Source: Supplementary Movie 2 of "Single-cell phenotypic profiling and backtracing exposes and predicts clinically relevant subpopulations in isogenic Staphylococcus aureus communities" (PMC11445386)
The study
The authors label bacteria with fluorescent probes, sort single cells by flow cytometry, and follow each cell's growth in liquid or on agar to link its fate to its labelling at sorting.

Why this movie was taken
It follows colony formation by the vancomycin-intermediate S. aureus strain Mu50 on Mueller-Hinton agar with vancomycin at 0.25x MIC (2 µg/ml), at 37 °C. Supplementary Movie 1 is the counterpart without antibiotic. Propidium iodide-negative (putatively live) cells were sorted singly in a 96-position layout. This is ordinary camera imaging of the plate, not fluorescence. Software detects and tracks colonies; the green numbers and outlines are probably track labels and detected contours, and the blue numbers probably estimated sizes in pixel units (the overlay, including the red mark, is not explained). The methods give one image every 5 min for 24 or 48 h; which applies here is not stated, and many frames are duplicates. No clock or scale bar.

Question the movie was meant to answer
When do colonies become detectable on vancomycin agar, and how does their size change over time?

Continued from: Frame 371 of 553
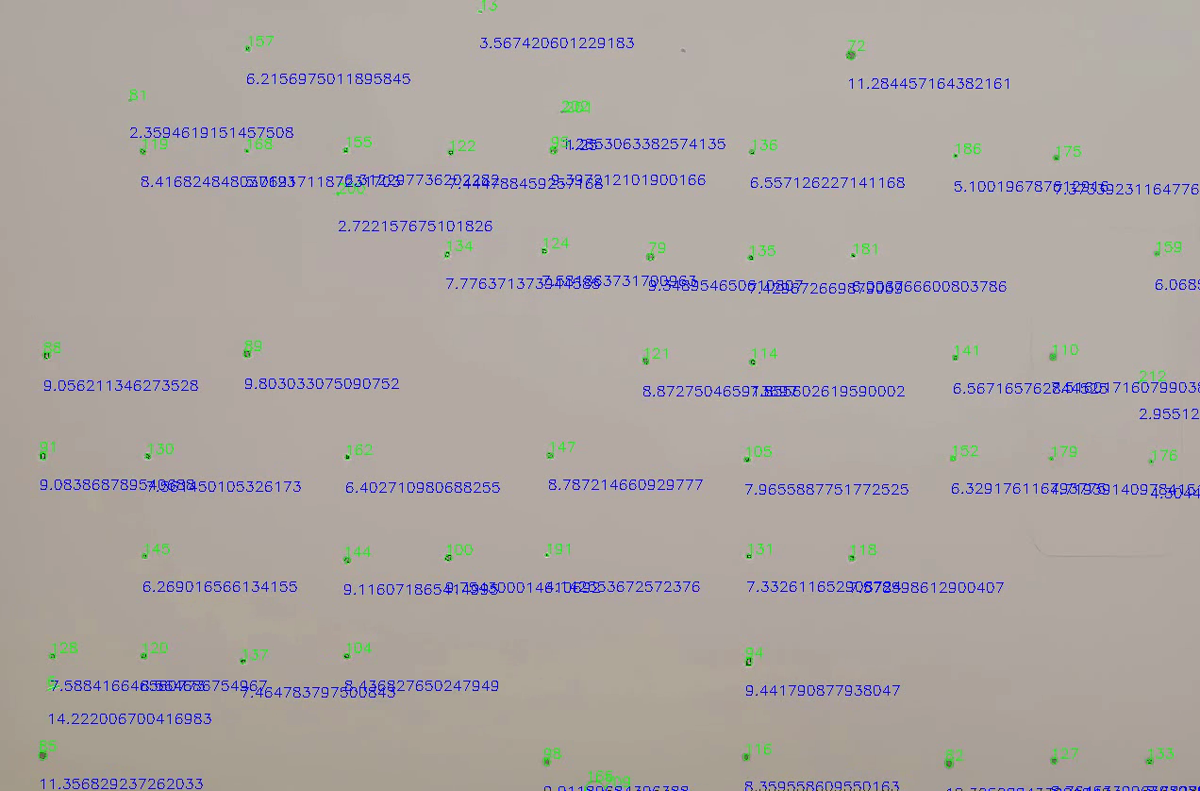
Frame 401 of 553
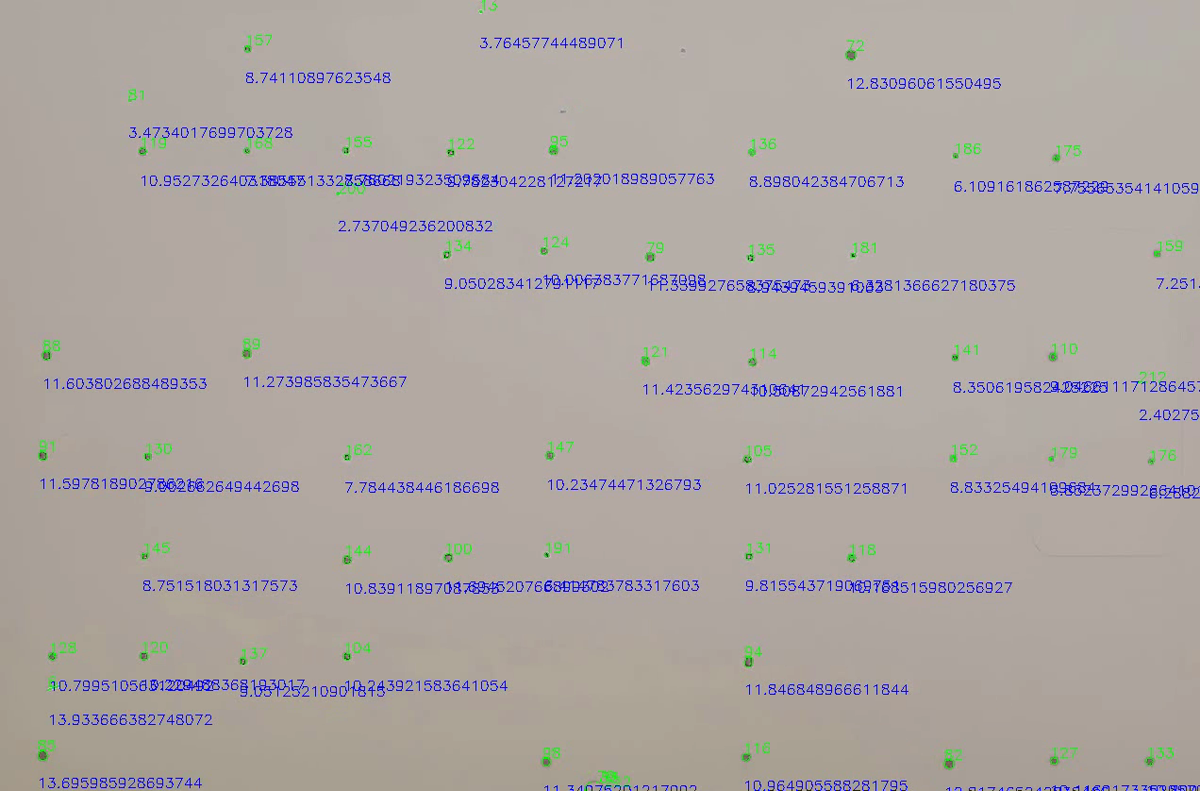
Nearly all the Mu50 colonies on the sort lattice keep widening over at most about 2.5 h, so sub-MIC vancomycin and local nutrient use have not yet brought a general stop to growth. Gains are mostly 1.5 to 3 units from very different starting sizes: 4.1 to 6.4, 8.0 to 11.0 and 11.4 to 13.7. That still fits a rim advancing at its own pace, whatever the size of the mound behind it.

The large colony that paused at 11.4 and those that held near 6.2, 6.3 and 4.1 have resumed. Several others now rise quickly and then linger near 11.4 to 11.8, so such shared plateaus probably come from pixel steps and smoothing, not arrest. One colony still sits near 6.3.

No new lattice site emerges. The last to be labelled remain among the smallest, near 6, and the earliest are the largest, suggesting that differences in founder lag or early division persist as differences in size. Off-lattice objects show no sustained growth.

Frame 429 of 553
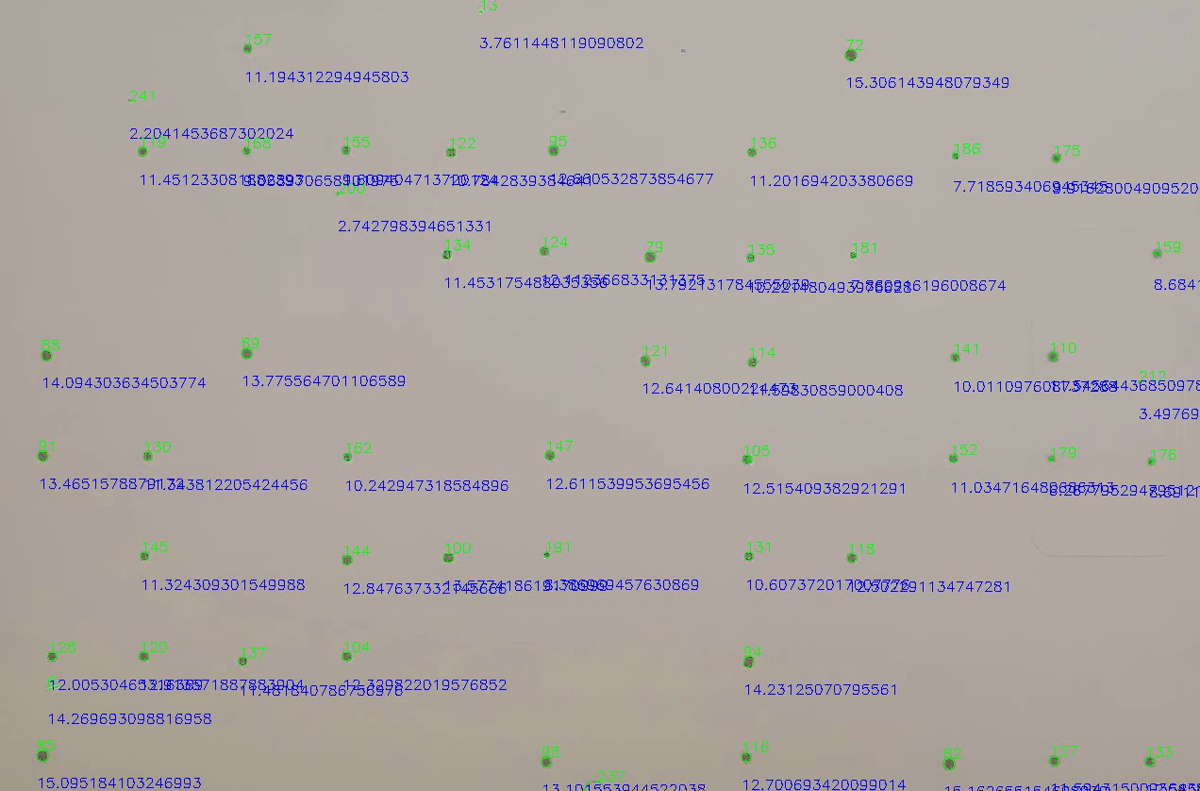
The Mu50 colonies are still expanding on vancomycin with no common slowdown. Over at most about 2.3 h, colonies of very different starting sizes gain nearly the same width: 7.8 to 10.2, 8.7 to 11.2, 11.6 to 14.1 and 12.8 to 15.3. If these are diameters and mound shape holds, volume doubled about 1.2 times in the smallest but only 0.8 in the largest. Whole-colony multiplication is therefore probably falling while the margin keeps its pace, as expected if only edge cells drive spreading; whether buried cells slow or simply add height cannot be seen from above. Nutrient depletion and vancomycin have not visibly stopped that advance.

The colony that had seemed stuck at 6.3 holds there, then reaches about 7.9, so it was not arrested. Several others now linger near 12.6, again suggesting pixel steps. Two gain under 1 unit, too little to call slow lineages yet.

No new lattice site emerges. One small off-lattice detection creeps from 2.4 to 3.5 and flattens, too weak to call growth.

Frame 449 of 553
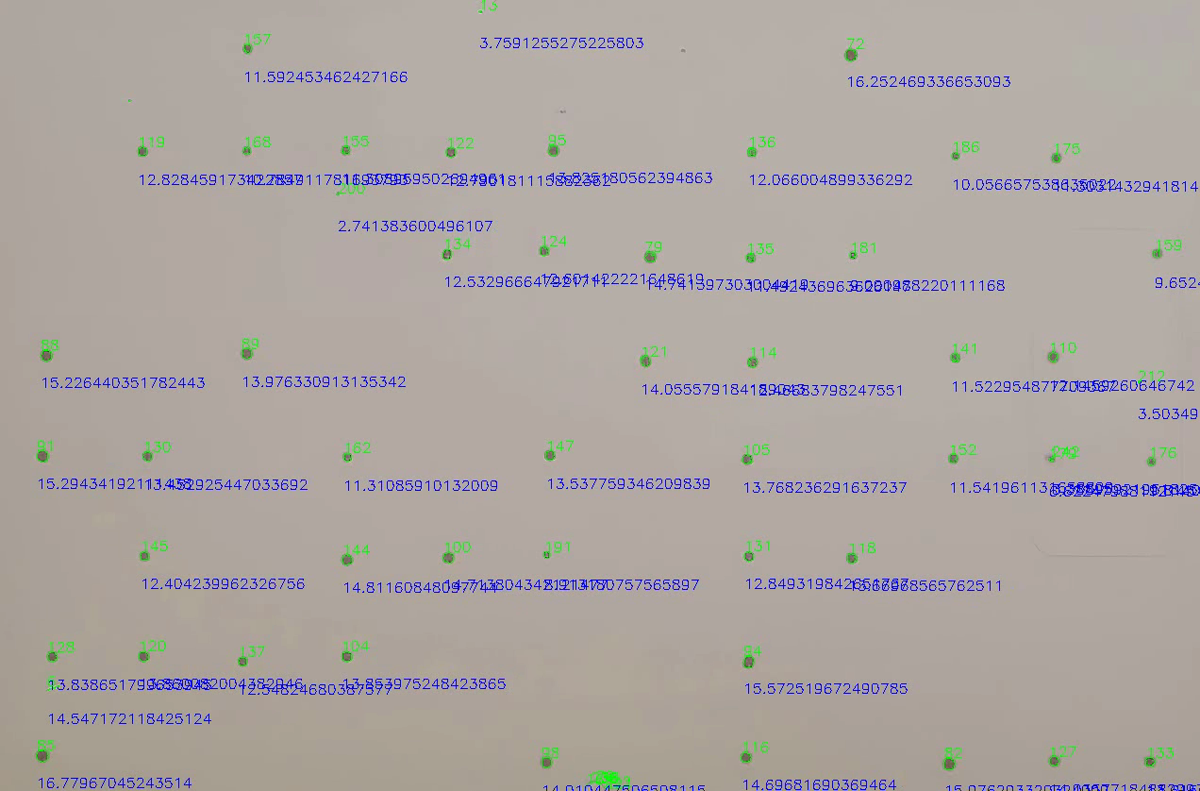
Dividing Mu50 cells are still pushing most colonies outward on vancomycin over at most about 1.7 h. Widths gain mostly about 1 to 2 units across a broad size range: 10.6 to 12.8, 12.5 to 13.8 and 15.1 to 16.8. If these are diameters and mound shape holds, the last two gained only about 0.4 to 0.5 volume doubling, so their rims could be advancing while buried cells probably contribute less. Whether that advance is starting to slow, as local nutrients fall or waste builds up, cannot yet be judged: the largest colony holds near 15.4 before reaching 16.3, and a small one sits near 7.8 before rising to 10.1.

One colony barely moves, from 13.8 to 14.0, a possible early plateau or another pixel step. A faint colony dips from 6.3 to about 5.8, recovers to about 6.6 and gains a second label, so its outline is probably fragmenting and its apparent slowness is unreliable. No new lattice site emerges; the clustered off-lattice outlines near the lower edge of the field are probably not colonies.

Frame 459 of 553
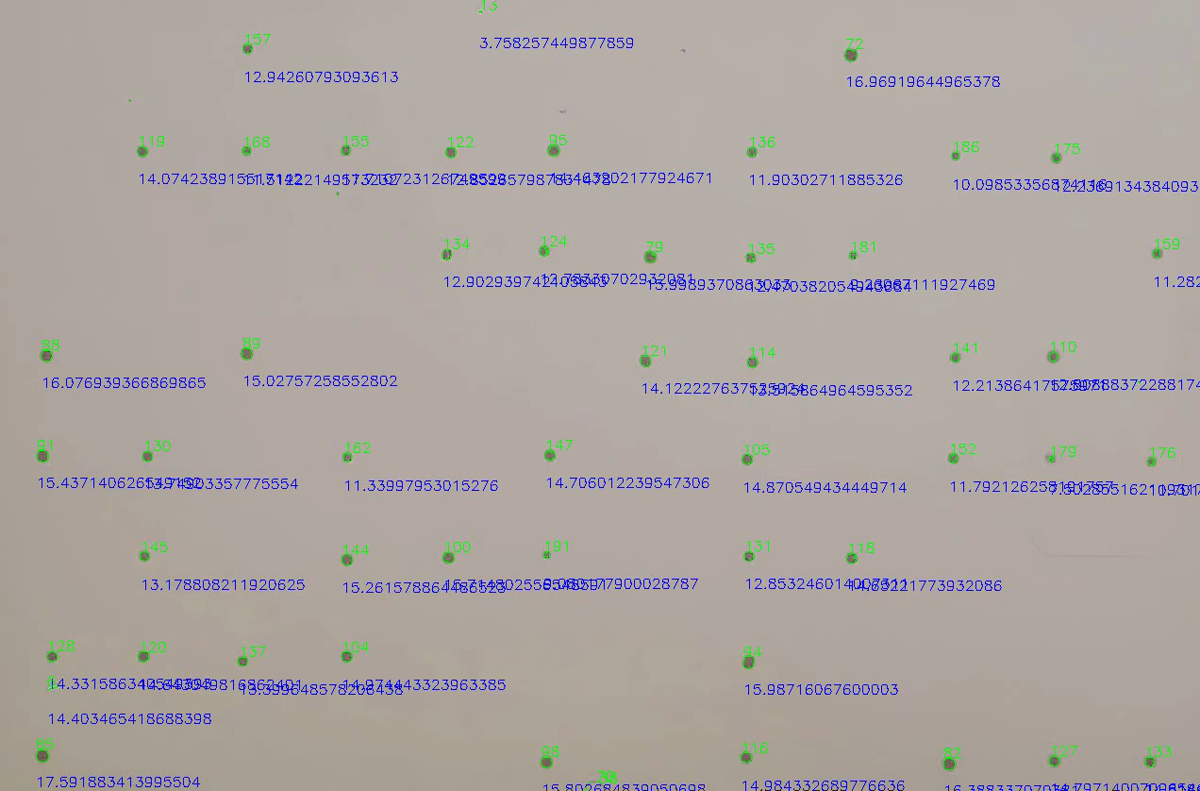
Mu50 colonies are still widening on vancomycin without a clear slowdown, so dividing cells, probably mainly at the nutrient-fed margin, keep the edge advancing. Over at most about 50 min, many gain roughly 0.7 to 1.3 units across the size range: 11.6 to 12.9, 13.8 to 14.9 and 16.8 to 17.6. If these are diameters and mound shape holds, the largest of these gained only about 0.2 volume doubling, still consistent with slower growth in buried cells.

Several others hold, including those near 10.1, 11.3 and 12.9, while one rises from 12.1 to 12.4 and returns to 11.9. At this scale, pixel steps and smoothing can explain these pauses, so they do not show arrest. The possible early plateau I noted near 14.0 now looks unlikely, because the two colonies at that size have reached 15.0 and 15.8.

The faint colony loses its duplicate label and rises from about 6.6 to 7.5, so its fragmented outline had probably understated its growth. No new lattice site appears.

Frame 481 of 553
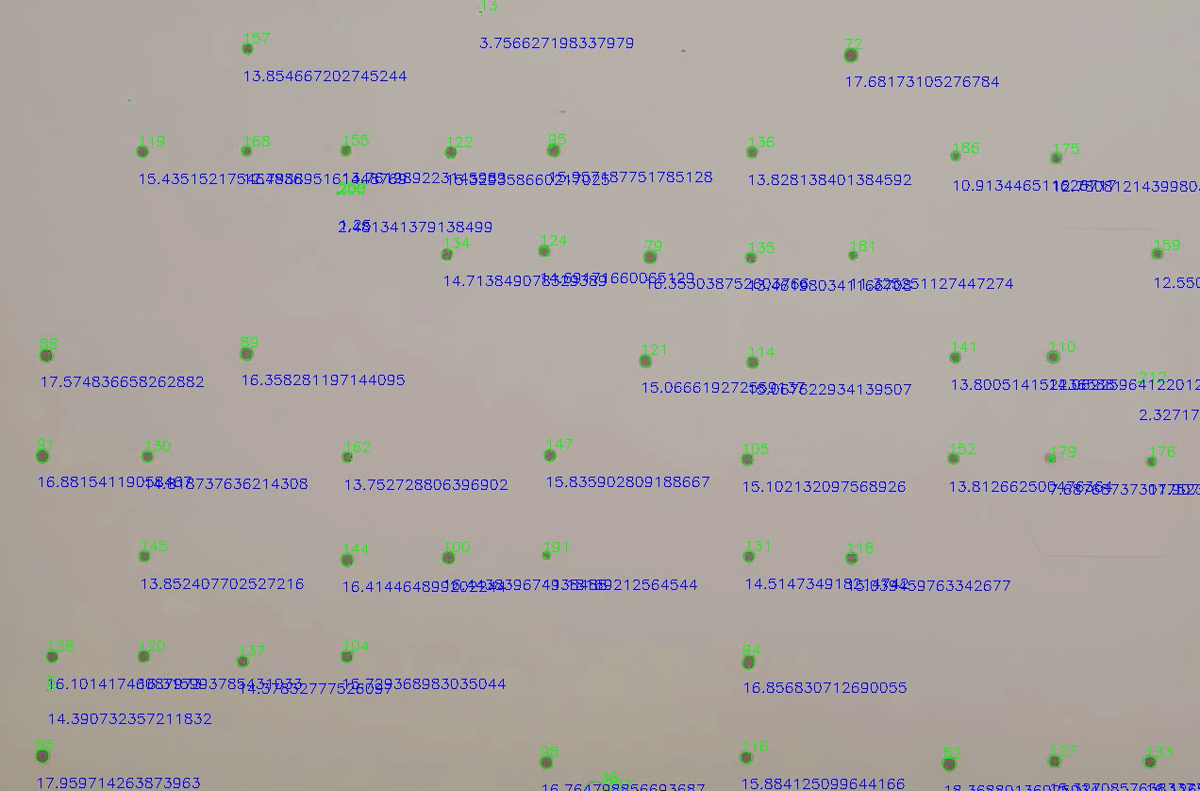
Mu50 cells are still dividing and widening their colonies on vancomycin, but there is now a first hint that the larger colonies are slowing. Over at most about 1.8 h, smaller ones go from 11.3 to 13.8, 9.3 to 11.3 and 11.8 to 13.8, whereas several large ones gain under 1 unit: 17.0 to 17.7, 16.0 to 16.9 and 17.6 to 18.0. Cells at the margins of big, older mounds may be depleting nutrients around them, or accumulating waste. Drug stress could contribute, but nothing here isolates it.

The hint is weak. One large colony goes from 16.4 to 18.4, and many readings linger near shared values of 13.8, 15.1 and 16.4, so pixel steps can hide a real advance: the 14.1 colony stalls near 14.3, then reaches 15.1.

The faint colony barely changes, from 7.5 to 7.7, but its patchy outline prevents calling arrest. The new small off-lattice labels, near 1.3 to 2.5, show no sustained growth, and no new founder emerges.

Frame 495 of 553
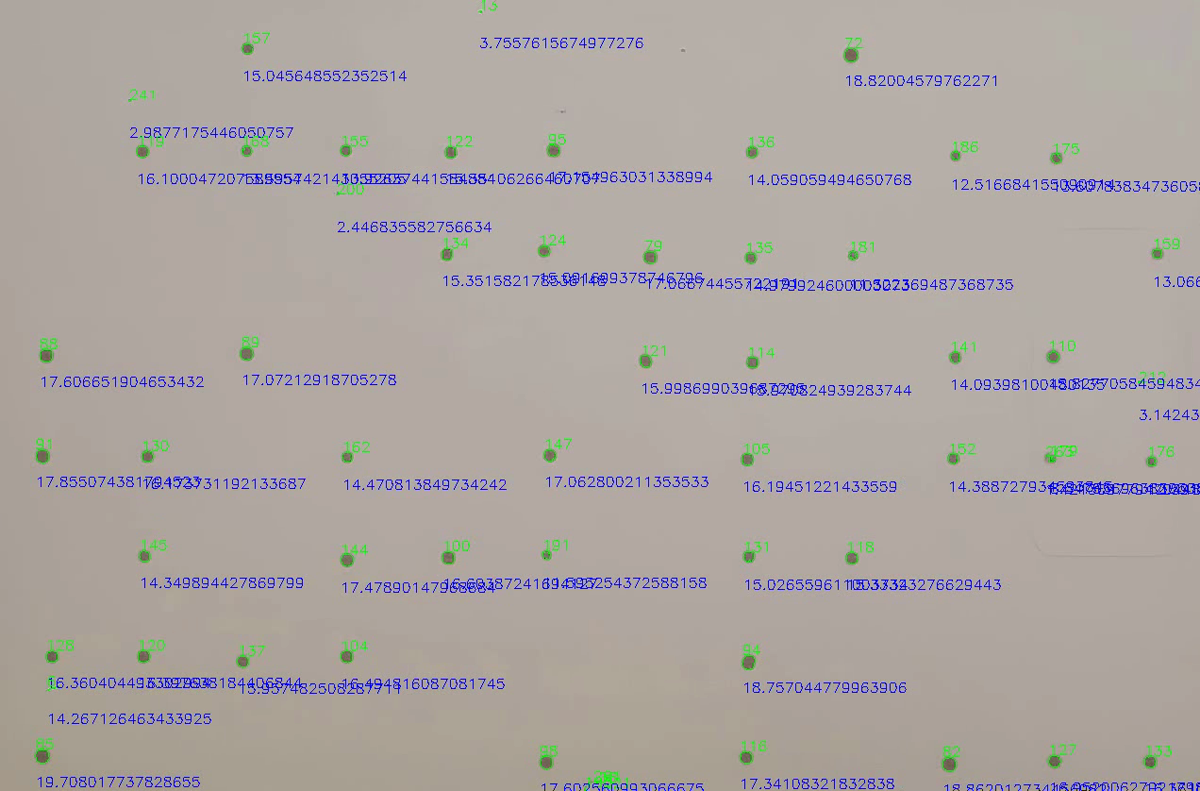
Mu50 cells are still driving the colony margins outward on vancomycin, and the slowing I suspected in the larger colonies now looks unlikely. Over at most about 70 min, colonies that had seemed to lag gain as much as smaller ones: 18.0 to 19.7, 16.9 to 18.8 and 17.7 to 18.8, against 10.9 to 12.5 and 13.9 to 15.0. If these are diameters and mound shape holds, the first two still gained only about 0.4 to 0.5 volume doubling, so buried cells are probably contributing less while the rim remains supplied.

Slow readings now occur at several sizes: one colony holds at 17.6, others go from 13.8 to 14.1 and 11.3 to 11.5. Local crowding or drug stress could vary growth, but pixel steps remain the simpler explanation.

The faint colony rises slightly, then gains a second label, so its outline is fragmenting again. No new founder emerges; one off-lattice detection rises from 2.3 to 3.4 and falls back, unlike sustained growth.

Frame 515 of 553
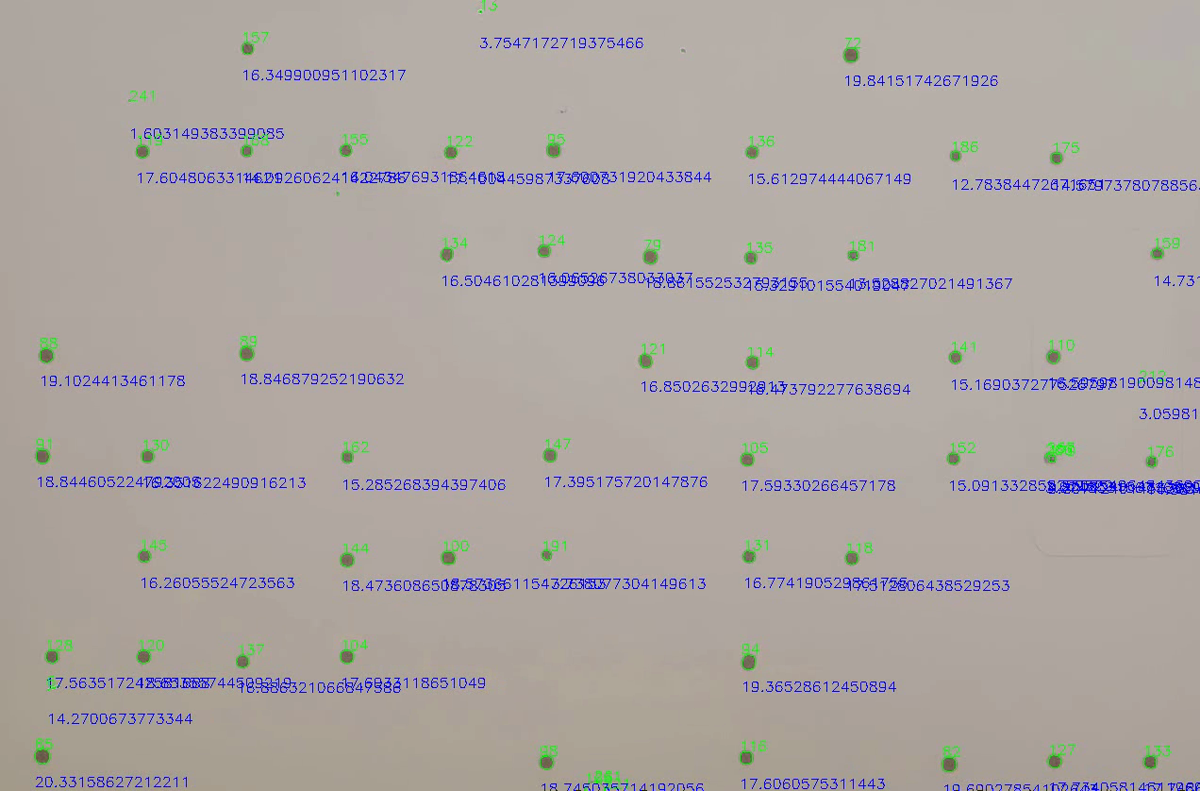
Dividing Mu50 cells still widen nearly every colony on vancomycin over at most about 100 min, mostly by 1 to 2 units: 11.5 to 13.5, 14.3 to 16.3 and 15.3 to 17.5. The "slow" colonies I flagged at 17.6, 13.8 and 11.3 were not arrested, as those at 17.6 and 11.5 have reached 19.1 and 13.5. Another sits at 17.6, then climbs to 18.7, while two now linger near 17.4 to 17.6, so shared plateaus remain a likely measurement effect.

The very largest gain somewhat less, 19.7 to 20.3 and 18.8 to 19.4. Local nutrient depletion could be starting to restrain the biggest rims, though a neighbour in that class adds a full unit, from 18.8 to 19.8, and across all colonies the tie between size and gain is too weak to rely on.

The faint colony, briefly outlined under one label, rises from about 8.8 to 9.2 before fragmenting again. It sits on a faint mark that was in the agar from the first frames, so the mark probably breaks up its outline and its low readings say little about its growth. No new founder emerges.

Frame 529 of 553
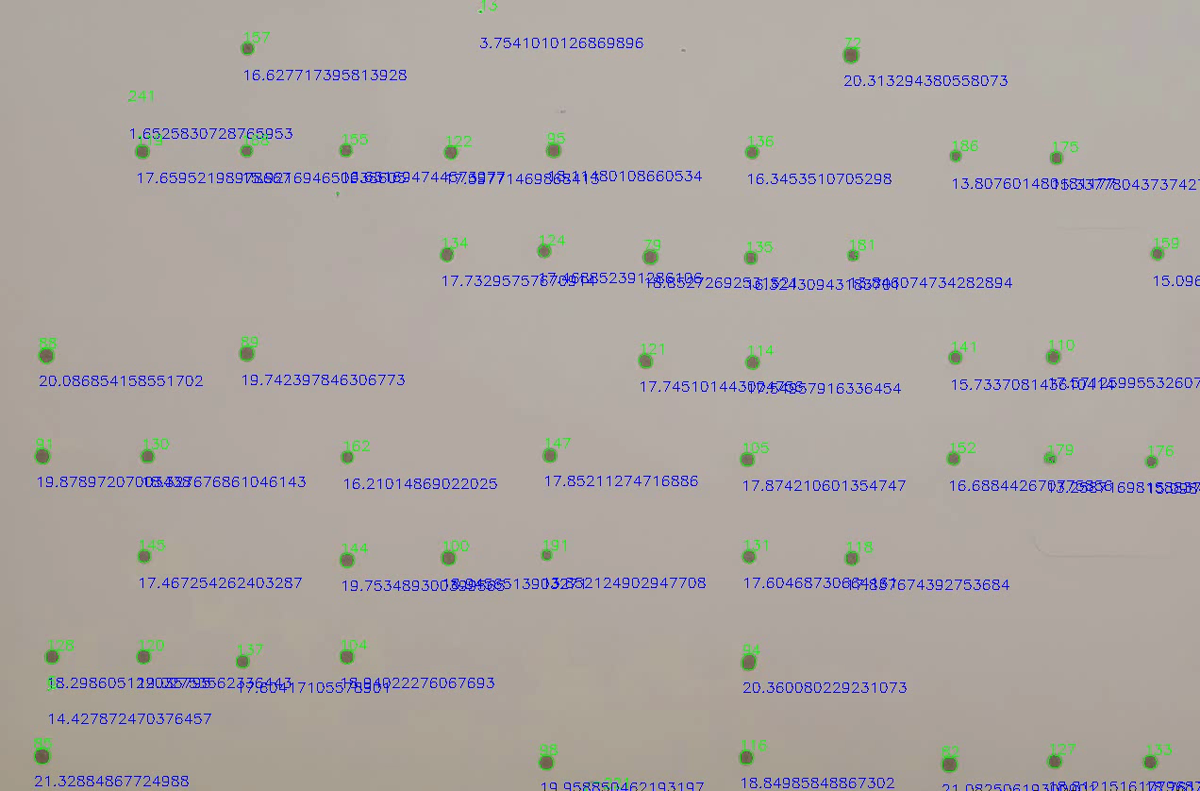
Dividing Mu50 cells are still widening most colonies on vancomycin over at most about 70 min, including the biggest, so the restraint I suspected at 515 in the largest rims is not borne out: they go from 20.3 to 21.3, 19.4 to 20.4 and 19.7 to 21.1, against 12.8 to 13.8 in a small one. If these are diameters and mound shape holds, the first gained only about 0.2 volume doubling, which fits spreading driven by cells at the margin while buried cells slow or add only height.

A few colonies barely change, near 17.6 and 18.7, and another holds at 17.6 almost throughout before edging up to 17.9. Shared values again suggest pixel steps rather than arrest.

The faint colony's fragments resolve into one outline near 13.2, up from readings of about 9. That jump is too abrupt for growth, so its split outline, probably broken by the mark beneath it, had understated its size. No new founder emerges.

